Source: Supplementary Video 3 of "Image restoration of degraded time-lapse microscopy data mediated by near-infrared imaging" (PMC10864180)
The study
The authors film living GFP-expressing samples by light-sheet microscopy, and test a neural network (IR2) trained on fixed samples imaged both in GFP and with a longer-wavelength dye bound to the GFP. For pescoids the dye was the far-red AlexaFluor647.

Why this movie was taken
It applies the method to a live time-lapse of a pescoid, an organoid-like explant of cells taken from zebrafish embryos at the 256-cell stage and cultured. Top: 3D reconstruction of the live GFP recording. Bottom: the same recording after processing by the IR2 network; it is computed from the GFP images, not a second label. Both are greyscale. The text does not name the GFP line used for the pescoids. Imaging was at 28 °C on a two-view light-sheet microscope, with a plane every 2 µm and the opposing views fused. The movie covers about 10 h; the frame interval is not given and no clock is printed. Whether the viewpoint also moves is not stated. Scale bar 50 µm.

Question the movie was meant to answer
What can be seen of the developing pescoid and its cells over time in the original and in the processed recording, and do the two differ?

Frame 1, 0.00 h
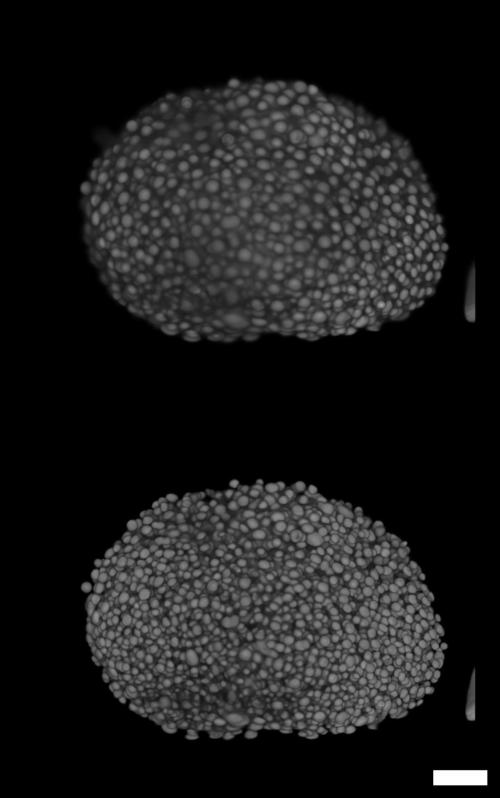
A pescoid is a piece of zebrafish blastoderm cut free of its yolk at the 256-cell stage and left to organise itself. In other work, such explants close into a ball, carry on dividing, activate their own genome, and use maternally seeded Nodal signalling, with Wnt and BMP, to place mesendoderm at one side. Many then elongate through directed cell rearrangement. This recording asks how much of that behaviour can be followed cell by cell in live GFP, and whether IR2 processing shows more of it.

The explant is now a compact, broadly oval mass, about 330 µm by 235 µm, with no drawn-out pole. Its surface alone carries many hundreds of GFP-bright ovals, so the cells have already divided repeatedly since the 256-cell stage. Most ovals are about 8–12 µm across with dark gaps between them, which suggests nuclei, though the GFP line is unnamed. A few larger ones could be nuclei of a flattened outer covering layer or cells near division. The ovals crowd most tightly toward one end, but that alone does not establish an axis.

The original blurs over the middle, probably because tissue scatters GFP light; there the processed version resolves many small, closely packed ovals, which remain a network's inference.

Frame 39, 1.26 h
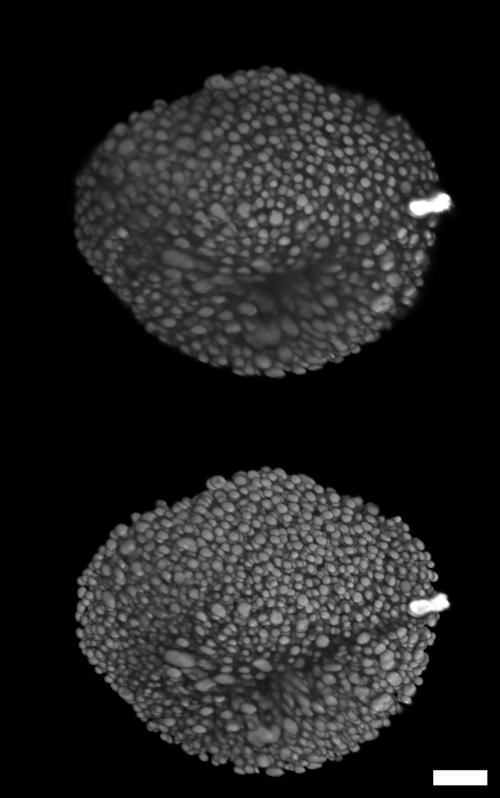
The pescoid is not developing in this interval: the viewpoint is swinging round a single recorded time point. The opening view matches the volume the study shows separately as the first image of this time-lapse. Every surface cell, and a very bright body beside the explant, then moves in one perfectly smooth sweep. The apparent thickening, from about 245 to 285 µm, is therefore a change of aspect and not growth.

The new face carries a groove, so the mass is not evenly convex. The groove was already present and cannot be deepening within one time point, though part of its dimness may be weak signal from a poorly lit side. Near it many GFP-bright ovals are enlarged or stretched, one nearly 30 µm long, and some point into the fold, while those on the convex face stay small and rounded. In other explants a wound site remains where the blastoderm was cut from the yolk, Nodal signalling starts in cells beside it, and the surface expresses a covering-layer keratin (PMC7190352). This face could be that healed margin, with flattened covering cells under tension, but nothing here marks it. The processed version separates slender ovals inside the fold where the original is hazy.

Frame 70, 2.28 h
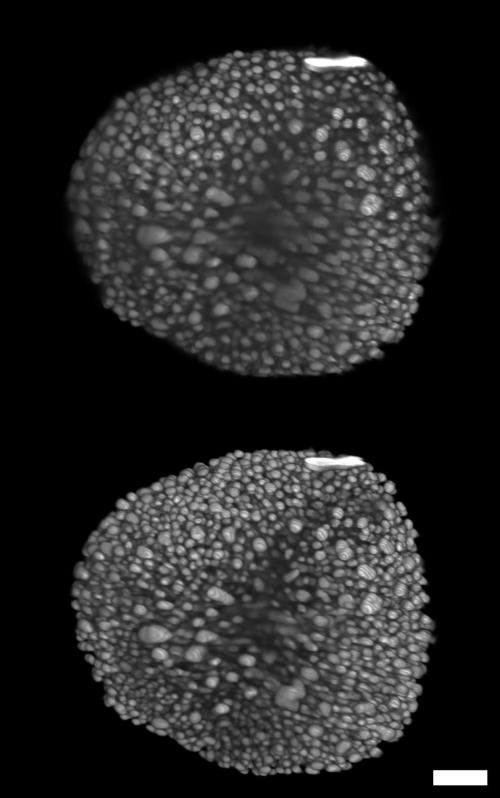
The pescoid still shows the same recorded moment, a compact ball with no protruding pole, now seen with its hollow facing us. Slender GFP-bright ovals point toward the hollow from several sides. That fits cells stretched around a drawn-in region, perhaps the healed cut surface, although cells crowding inward before the image was taken would leave the same pattern.

The hollow looks broader, and two large ovals beside it appear to move from roughly 100 to 140 µm apart. All landmarks turn together smoothly, so this is loss of foreshortening and not opening of the tissue. For the same reason, the fact that these ovals stay whole says nothing about whether they divide. They could be nuclei of covering cells, polyploid nuclei, cells near division or clusters. The fine stripes across several others probably reflect the 2 µm plane spacing rather than chromatin.

The processed version sharpens slender ovals along the hollow's floor; the original shows some only faintly, so part of that lining is inferred.

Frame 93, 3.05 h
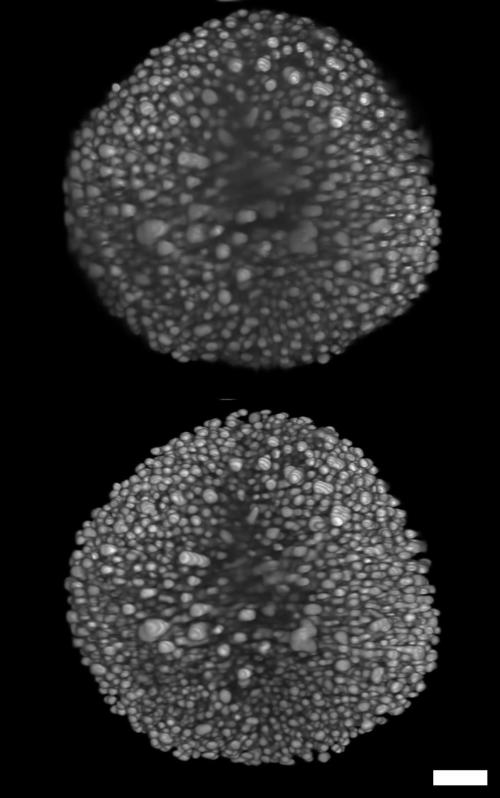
The pescoid shows no development over this interval, because the viewpoint is still circling the first recorded image and almost no biological time passes. A barrel-shaped GFP-bright oval, a row of brighter ones and the two large ones keep their shapes and order while shifting together in one smooth sweep. The taller outline, from about 310 to 335 µm, is a change of aspect, and the large pair stays about 140 µm apart.

In embryos of this age at 28 °C cells usually divide within an hour or two and neighbours shuffle. The absence of any split or exchange among hundreds of cells therefore says nothing about cell behaviour here; it is what one frozen time point looks like.

One large oval looks lobed in both versions, so it could be a multilobed nucleus or several overlapping nuclei. The dim floor of the hollow may be partly deep or poorly lit tissue, so its depth is uncertain.

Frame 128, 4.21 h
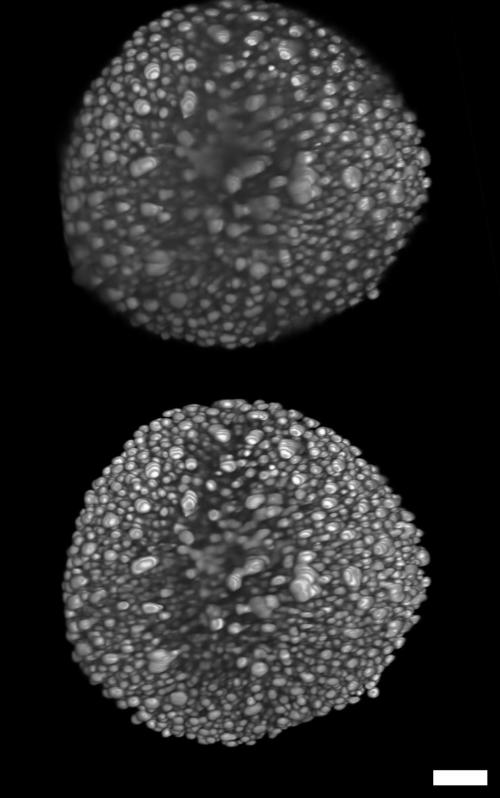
The pescoid's cells now change their arrangement, because the live time-lapse starts here. The smooth turn ends at about 3.3 h, the image holds still briefly, and from about 3.4 h the ovals shift in discrete steps and neighbours differ between frames. If the roughly 10 h of recording fills the rest of the movie, each new image is about 4 min later, and this moment lies only about 1.2 h into it.

Large ovals collect in the once-dim hollow. The lobed oval, with smaller ones lined up against it, forms a column about 45 µm long. Much of the motion is rotation of the whole explant: the barrel-shaped and lobed ovals swing around each other by about 25° between 3.8 and 4.2 h. Their spacing also grows, from roughly 125 to 142 µm. Cells may be rising into the hollow or its rim spreading, though residual tilt could contribute.

The large ovals persist without a traceable division, and the mass stays compact with no extending pole. The floor ovals appear in both versions, crisper after processing, so their emergence is not a network invention.

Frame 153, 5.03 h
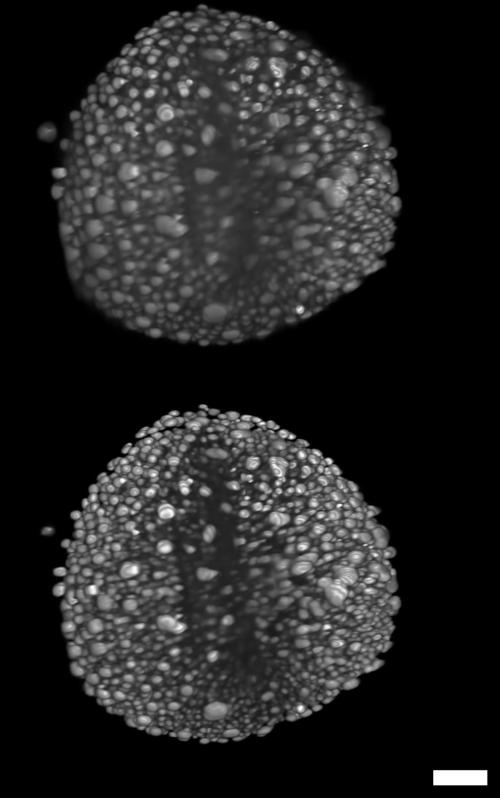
The pescoid rolls so that its facing surface slides sideways as a sheet, and the large GFP-bright ovals leave a dim band that stays where it is. The barrel-shaped and lobed ovals, one on each side of the band, move the same way by about 25–30 µm. Their spacing changes only from about 142 to 148 µm. That does not look like cells migrating from one bank to the other or a cleft opening between them. The band, about 200 µm long, is more likely poorly lit tissue midway between the two opposed imaging directions, though a shallow fold could lie there too. The two ovals also swing about 18° around each other, mostly early on. Slender ovals point across the dim band, as stretched or inward-moving cells would.

The lobed column fans into a V of overlapping ovals, favouring several nuclei over one multilobed nucleus. Single rounded bodies now lie at or just off the margin, probably loose or shed cells. In the processed version, dark slits underlie one row of marginal ovals, consistent with a thin covering layer. The explant remains compact, without an extending pole.

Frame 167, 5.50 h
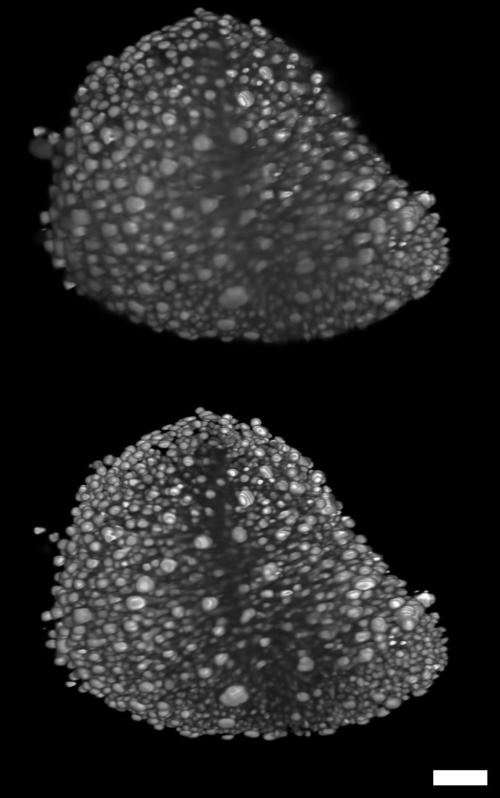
The pescoid loses its compact, rounded form as the end with small, densely packed GFP-bright ovals begins to jut out. A shoulder appears beside the lobed cluster at about 5.2 h, then the margin next to it flattens and turns slightly concave. The explant lengthens from roughly 330 to 385 µm while its other dimension falls slightly, from about 316 to 305 µm. This could be the first step of elongation. In other pescoids, a Nodal-dependent mesendodermal pole extends by planar-cell-polarity-driven convergence and extension (PMC7416079), but nothing here marks cell fate. Slender ovals point toward the lobe, as converging or stretched cells would.

Rolling also contributes: ovals on the facing surface shift together by about 50 µm, so part of the lobe may have turned into profile. Large ovals cross the dim band, which barely moves, so the band is mainly weak signal between the two imaging directions.

One compact, very bright body behaves differently. Between 5.1 and 5.5 h it passes about 60 µm across its neighbours, toward the shoulder side, while a heart-shaped oval beside its path hardly follows. It could be a migrating cell or a loose, dying one sliding over the surface. Both versions show the lobe, so IR2 did not create it.

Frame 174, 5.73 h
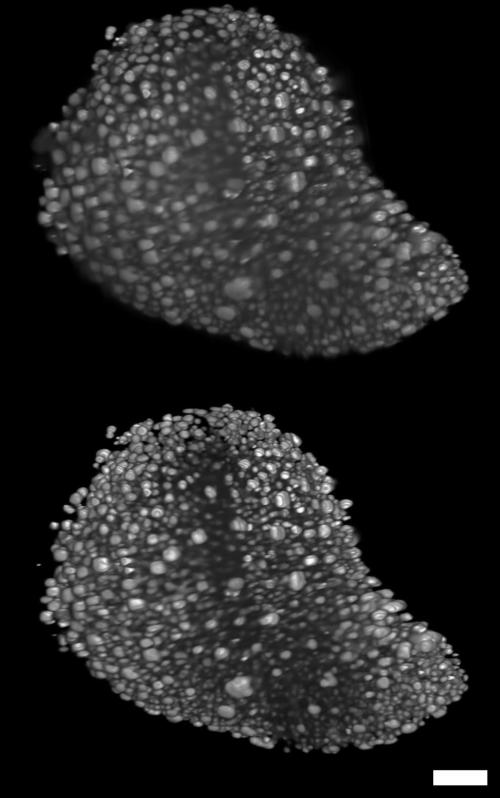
The pescoid keeps changing from a ball into a pear, with a broad body and a narrower lobe of small, crowded cells. The waist between them deepens from roughly 12 to 24 µm, and the longest dimension grows from about 385 to 415 µm. The whole explant also turns by about 10° about a large oval that barely moves, which accounts for most of the tip's displacement. Turning in this plane cannot lengthen the explant, so either it is extending or a remaining roll is bringing more of the lobe into profile. Other blastoderm explants also round up and then become pear-shaped as they form an extension (PMC7190352). If it is real extension here, cells converging at the waist could drive it, and slender ovals there point toward the lobe, but I cannot see neighbours exchanging at the waist.

Large ovals move together by 35–40 µm, and one dims as it enters the stationary dark band, which confirms that the band is largely an optical shadow.

Both versions show the waist. IR2 drops a hazy body beside the explant, so its blank areas do not prove absence.

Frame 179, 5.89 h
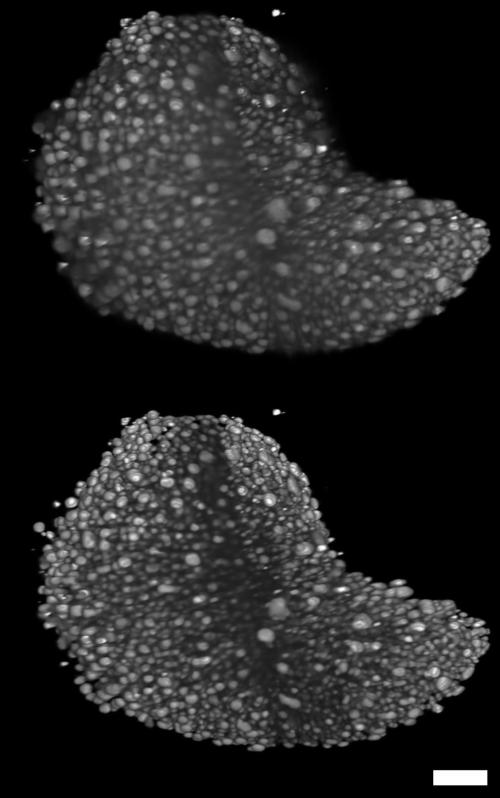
The pescoid now has a distinct lobe beside its body, but a sudden roll produces much of this change. Between 5.79 and 5.83 h, a large lobed GFP-bright oval and its round neighbour, probably the same pair, jump about 60 µm while staying roughly 30–34 µm apart. The large ovals on the shoulder disappear and smaller ones replace them. Cells could hardly migrate that far together between two successive images, so the explant probably slipped or rolled; a gap in the recording is also possible.

The waist deepens from about 25 to 38 µm at the jump and then to 50 µm by 5.89 h, so about half of the deepening follows the jump. The longest dimension reaches about 433 µm, having hardly changed at the jump itself. A further roll could still expose more of the lobe, so this is weak evidence for extension. A true lobe must nevertheless exist, since turning alone cannot create one. Slender ovals at the waist point along it, as expected if cells converge and lengthen the tissue, though pulling or bending would also align them.

IR2 draws a crisp shoulder margin where the original is hazy, so cell edges there are inferred.

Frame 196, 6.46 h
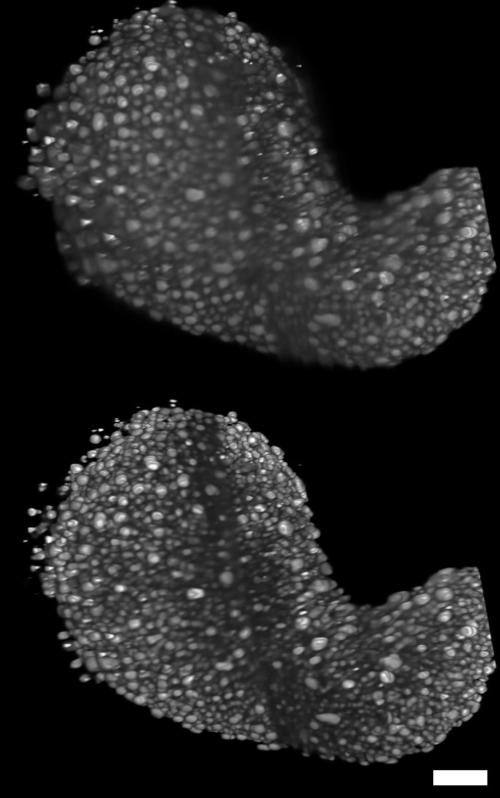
The pescoid's lobe is becoming a curved arm, and much of it is now passing out of the recorded volume. From about 6.09 h its end is a straight cut in both versions, so the blunt tip is not biological and total length is no longer measurable. The bay beside the waist deepens gradually, from about 50 to 90 µm below a line bridging body and arm, and the inner margin of the lobe changes from sloping away to curling up.

Cells at the waist and the lobe's base travel together toward the arm: one long GFP-bright oval shifts about 40 µm. Its distance from a large oval in the lobe falls from roughly 97 to 81 µm, mainly across the arm, which fits tissue narrowing as it lengthens. Residual roll could also shorten it.

One large body at the waist comes apart. It becomes two-lobed from about 6.2 h, and from about 6.39 h it shows as two GFP-bright ovals that move from 19 to 25 µm apart by 6.46 h, in both versions. This could be a division, or two nuclei that lay over each other being drawn apart; no clear chromosome plate is seen, so I cannot choose. Compact bright bodies remain off the body's far side, probably loosely attached or shed cells.

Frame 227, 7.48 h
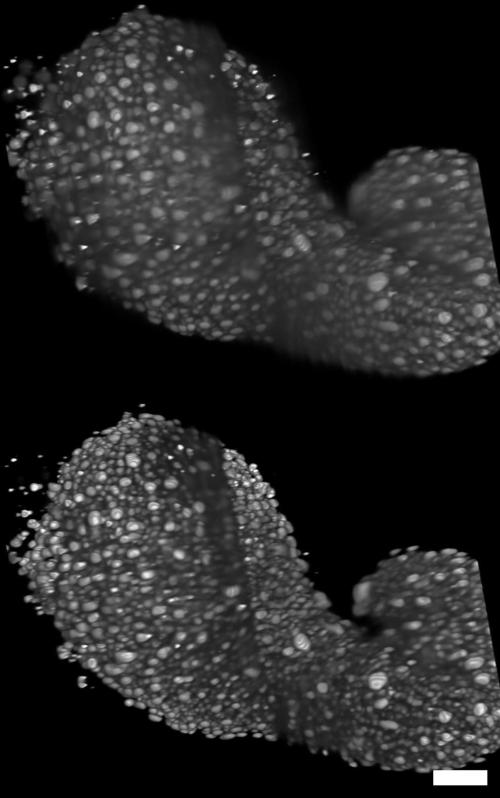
The pescoid's arm now lengthens and curls back toward the body, turning the open bay into a narrow cleft. The two large ovals that separated at the waist keep drawing apart along the arm, from about 25 µm at 6.46 h to 50 µm by 6.62 h and 82 µm by 7.48 h. The striped one stays near the waist while the other travels down the arm. Cell division alone would not push sisters this far, so the tissue between them is probably being stretched or other cells are moving in. The neck narrows much less: about 140 to 120 µm in the processed version, but only about 148 to 138 µm in the original. This supports convergent extension more than the outline did, though changing tilt could contribute and no neighbour exchange is traceable.

The inner face of the arm turns upright by about 6.8 h and then overhangs toward the body. Faster lengthening on the outer side, or tension along the inner side, could bend it. Large smooth lumps there are probably covering cells or a bunched fold. IR2 cuts dark slits beneath them where the original stays continuous, so that separation, and part of the neck's narrowing, is inferred.

The body's far side sheds most visibly around 7 h. Compact, very bright bodies roughly double there, then become fewer by 7.48 h. In the original, dim rounded bodies about 15 µm wide lie among them, and IR2 almost removes these. Dying cells with condensed nuclei and leaked GFP would look like this, but no death marker is present.

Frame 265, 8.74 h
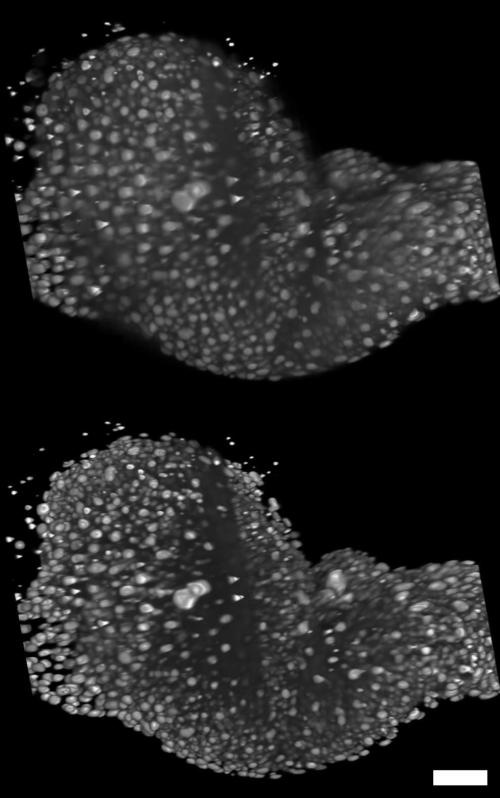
The pescoid settles into a broad body with a nearly straight arm, and the bay between them shallows from about 110 to 65 µm below a line bridging body and arm. Most of this happens by 8.31 h, while surface landmarks are replaced, so rolling probably contributes heavily. After that, the shape barely changes. The curl I described at 7.48 h therefore may have been partly a turning view, although fusion of the facing margins or release of tension could also fill the bay.

A large GFP-bright oval and its neighbour, distinct at 7.91 h, overlap into a two-lobed body about 35 µm long that persists. Closely apposed large nuclei or clumped cells fit better than division, since no separation is seen.

The body now meets the volume limit too. Its cut side exposes separate cells with dark gaps, much clearer in the processed version, consistent with loose tissue or fluid spaces beneath the covering. Other blastoderm explants form a fluid-filled cavity, usually at the end opposite the extension (PMC7190352), which is where these gaps lie, but no fluid is labelled here. IR2 makes another lump at the arm's base distinct where the original shows only a faint patch.

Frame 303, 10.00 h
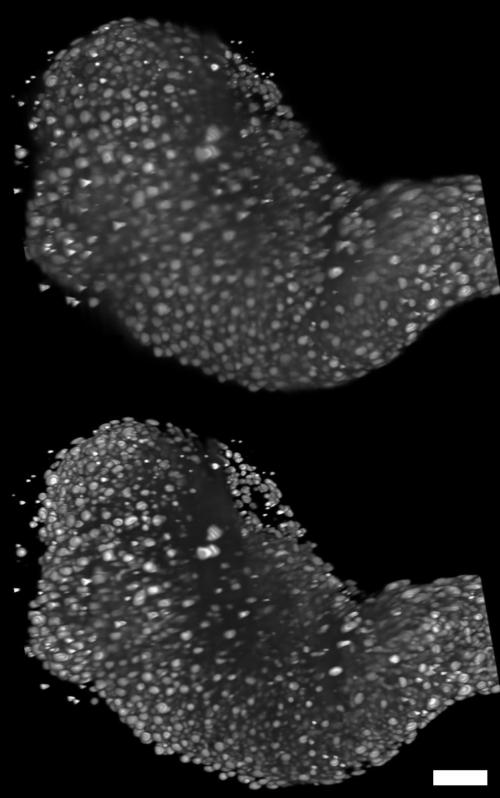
The pescoid stays a broad body with an arm, and I see no clear further elongation. Most of the change fits continued rolling: the large pair of GFP-bright bodies and its neighbours travel together about 50 µm across the body, toward its loosening side. The lump at the arm's base disappears by about 9.2 h, and the body's far side withdraws from the volume limit, leaving a smoother bend that could also involve unbending.

The two-lobed body resolves into two bodies whose apparent spacing grows to about 24 µm by 9.4 h and then falls to roughly 20 µm as their axis turns. They were already neighbours at 7.91 h, so my "closely apposed" reading was partly overlap, and this is not division.

On the body beside the bay, a patch of small ovals loosens around dark gaps from about 9.0–9.1 h. Tiny, very bright specks lie off its surface, as fragments of dying cells would. It could be loosened or shedding covering, or tissue around fluid. Both versions show it, but IR2 makes the gaps much blacker, so their emptiness is uncertain. Waist ovals still point along the arm, consistent with earlier convergence without proving it.

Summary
A pescoid is a cut-off zebrafish blastoderm that organises itself without its yolk. In other work, Nodal-dependent mesendoderm forms at one side, and planar-cell-polarity-driven convergence and extension lengthens the explant (PMC7416079, PMC7190352). Here it begins as a compact mass of many hundreds of GFP-bright ovals, probably nuclei. Until about 3.3 h the viewpoint only circles the first recorded image, so no development is shown. The live time-lapse runs from about 3.4 h, roughly one new image per 4 min if the stated 10 h fills the rest; the labels do not give culture age. From then on cells change arrangement while the explant also rolls. The rounded form breaks at about 5.2–5.5 h, some 3 h into the recording, when a lobe of small, crowded cells juts out. A waist deepens by 5.9 h, about half of it in or just after a sudden roll, and by 6.46 h the lobe is an arm leaving the recorded volume. From 6.39 to 7.48 h two large ovals at the waist separate along the arm from 19 to 82 µm while the neck narrows modestly. With waist ovals stretched along the arm, this supports convergent extension without proving it. Bright bodies gather off the body's far side, most around 7 h. Later changes are mostly rolling, with no clear further elongation by 10.00 h. I traced no certain division, no exchange of neighbours within the tissue and no cell fate; one bright body did pass across its neighbours at 5.1–5.5 h.

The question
The movie answers this partly. Both versions show individual ovals and the same change from compact mass (0.00 and 3.05 h) to lobed form (5.50 h) and armed form (6.46 and 10.00 h), so IR2 did not create the morphogenesis. They do differ. At 0.00 h IR2 resolves small, packed ovals where the original blurs, and at 6.46 h it sharpens the waist and margins. By 7.48 h it cuts slits under the arm's inner face that make the neck look about 20 µm narrower than in the original. Around 7 h it almost removes dim rounded bodies beside the explant, and at 10.00 h it blackens gaps in the loose patch. With no independent label of this live sample, the movie cannot show whether the added detail is correct. A dim band that stays in place while cells cross it is probably weak signal between the two imaging directions, and IR2 keeps it. Rolling and cropping also prevent reliable tracking and length measurement.

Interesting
First, a few large ovals sit among much smaller ones, clearest at 3.05 h, and one large waist body comes apart into two at 6.39 h. They could be covering-cell or polyploid nuclei, or clusters. I am confident of the size difference and the separation but not of the cause. A membrane label, a covering-layer keratin marker and DNA-content measurement would separate these.

Second, the arm arises from the end with small, crowded ovals and curves from 6.46 to 7.48 h. Unequal convergence or tension on its inner side could bend it. I am confident there is an arm, moderately confident that it extends, and unsure of the curl because the explant rolls. Tracking in an embedded explant, with blocked planar cell polarity signalling or laser cuts on either side, would test this.

Third, loose compact bodies on the body's far side roughly double between 6.46 and about 7.0 h, with dim rounded bodies among them, and a gapped patch opens beside the bay from about 9.1 h. This could be shedding, death, or tissue around a fluid cavity, which other explants form opposite their extension (PMC7190352). The bodies are clear but the cause is not. A live caspase reporter, a covering-layer label and a dye in the medium would help.

